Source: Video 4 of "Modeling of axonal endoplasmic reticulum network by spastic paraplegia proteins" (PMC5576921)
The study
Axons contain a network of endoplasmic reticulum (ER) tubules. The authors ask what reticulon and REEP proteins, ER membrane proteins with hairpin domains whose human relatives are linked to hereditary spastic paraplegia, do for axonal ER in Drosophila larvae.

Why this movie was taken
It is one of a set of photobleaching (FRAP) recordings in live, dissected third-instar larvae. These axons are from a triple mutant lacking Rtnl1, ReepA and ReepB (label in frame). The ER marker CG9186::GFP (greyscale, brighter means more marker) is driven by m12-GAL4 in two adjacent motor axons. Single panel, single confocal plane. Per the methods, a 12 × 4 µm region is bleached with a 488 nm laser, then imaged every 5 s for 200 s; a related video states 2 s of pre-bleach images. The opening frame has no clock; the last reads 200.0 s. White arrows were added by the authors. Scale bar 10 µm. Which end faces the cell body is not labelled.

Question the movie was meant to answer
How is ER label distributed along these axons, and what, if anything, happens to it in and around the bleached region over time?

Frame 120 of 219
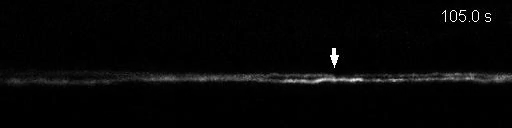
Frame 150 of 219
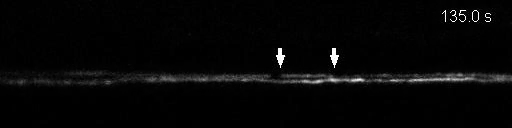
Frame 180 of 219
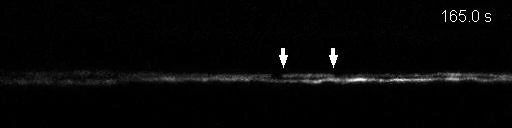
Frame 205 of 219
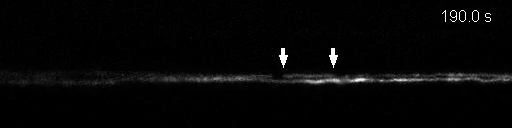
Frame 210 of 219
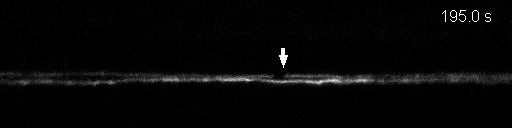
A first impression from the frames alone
A bright ER front travels steadily for more than 20 µm through the axon, opposite to the growth direction of the neighbour's tip. Seen: a sharp-ended bright strand lengthens from the far side of the box from about 110 s, crosses the once-bleached stretch by about 155 s and brightens the ER near the original gap by about 165-170 s, at about 0.3 µm/s. The other axon shows no matching front. Diffusing marker would slow and blur, so a moving tubule or ER element is the better inference. It also means late recovery in this axon is partly bulk transport. The mutant can therefore still move long ER elements without Rtnl1, ReepA and ReepB.

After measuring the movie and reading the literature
Long ER strand moves backward through bleached axon
In one fly motor axon lacking three ER-shaping proteins, a sharp-ended bright strand of endoplasmic reticulum moved about 26 µm toward the cell body at about 0.3 µm/s, and the bleached stretch refilled abruptly as it passed; a similar refilling front was seen in one of two normal axons.

What cannot be tested comes first: these files hold no microtubule or motor label, no photoactivation and no z-stack, so cause is open. The main event is single, in 1 of 2 axons.

Axonal ER looks static in bulk, and the authors bleach it to ask whether it is continuous. In Video 4 they describe one axon, where an ER gap closes and another opens. The other, unbroken axon does something different.

From about 110 s a sharp-ended bright strand appears 9 µm beyond the far side of the box and advances through it. Column-by-column step fits give 0.34 µm/s (0.31-0.37), r = -0.99, in 22 of 28 columns. A first fit of the onward path failed (3 of 14 columns); a refit with a window chosen after seeing the traces found 12 of 15 columns in sequence at 0.29 µm/s. The path is about 26 µm. The neighbour shows no step in 17 columns of the box.

The recovery is the strongest evidence for moved material. The axon stalls at 53-63 units from 50 to 135 s, against 105 before bleaching, then reaches 103-108 by 155-160 s as the strand passes; the neighbour stays at 24-31. Focal tilt should not spare the neighbour, though focus does drift elsewhere. Diffusion should not start late and outside the box. But distance against time alone does not decide (exponent 0.72), and the trailing edge is irregular. I put bulk ER movement at about 80%; extension and sliding cannot be separated, and dynein is inference.

Direction is retrograde by the paper's layout, opposite to the neighbour's tip.

Moving fronts appear in 3 of 3 other movies, wild type included, in both directions and at 0.07-0.28 µm/s. Refilling of the box by a front is rarer: 2 of 4 movies, this one and one of two wild-type axons in Video 1. So in this axon long ER movement does not need the three proteins; no mutant effect is shown, and frequencies were not compared.

The source reports this kind of movement, with 3-5 µm examples near 0.3 µm/s; a review discusses it as ER tubule transport by kinesin-1 and dynein. Neither describes this axon in what I read. What remains is its length and its part in recovery. The caption of Figure 5-figure supplement 1B infers recovery by diffusion, not ER movement; this axon is an exception, and similar diagonals are visible by eye in that figure. It is a new case of a known kind, with a caution for reading single axonal ER FRAP traces.

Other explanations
1. Diffusive front (about 4%). For: linear and square-root fits hardly differ (rms 0.52 and 0.65 µm), and the power-law exponent is 0.72. Against: onset 110 s after bleach, 9 µm outside the box in unbleached ER, narrow edge, plateau first.

2. Focal tilt or drift (about 7%). For: no z-stack; left half dims steadily (x = 120-300: 664 to 392), the lower ridge narrows from about 2.1 to 1.8 px as the front passes, and focus jumps at 195 s. Against: neighbour flat; ridge centre moves only about 0.3 px; membrane newly in focus inside the box should largely be bleached too (inference). The 195 s jump is later.

3. Membrane flow, tubule-to-sheet or swelling wave in existing ER (about 8%). Cannot be excluded by light microscopy here; still bulk movement rather than a sliding tubule.

4. Display or encoding artefact (below 1%): content changes at every 5 s time point and the front is confined to one axon.

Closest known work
Nearest: PMC5576921 (source; passages and figures opened). Same marker, preparation, kind of movement and speed (about 0.3 µm/s). Left as new: this undescribed axon, about 26 µm rather than 3-5 µm, and the abrupt refill of a bleached segment as it passes.

PMC7025499 (review; passages opened): says anterograde and retrograde ER tubule transport is seen superimposed on the stable axonal network, citing the source paper, and that kinesin-1 or dynein knockdown disrupts anterograde or retrograde axonal ER tubule transport, citing Farías 2019 (not opened). No measured event of this kind in the passages read.

PMC7090928 (passages opened): in vitro membrane tubes pulled by microtubule tips and kinesin; reviews ER sliding along microtubules as the main ER motility in cultured cells. Mechanism only, no axons.

PMC8302662 (passages opened): forced motor coupling redistributes axonal ER in neurons; kymographs are of lysosomes.

PMC10072275 (passages searched): Rtnl1 at presynaptic terminals; no ER movement in the returned passage.

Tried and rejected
Distance-time shape test: linear, square-root and power-law rms 0.52, 0.65 and 0.44 µm, not decisive. First continuation fit failed (3 of 14); refit with other rows and window gave 12 of 15. Step fit on the same columns early (20-105 s): 15 columns on a line, 0.47 µm/s, r 0.89, but only 1.22x and 5 s residual, so ordinary recovery can mimic a weak line; this also weakens the poorer fits in other movies. Trailing edge: only partly found. Mutant-specific or one-way behaviour: rejected by Video 1 and Video 2. Box refill as a general event: rejected, 2 of 4 movies.

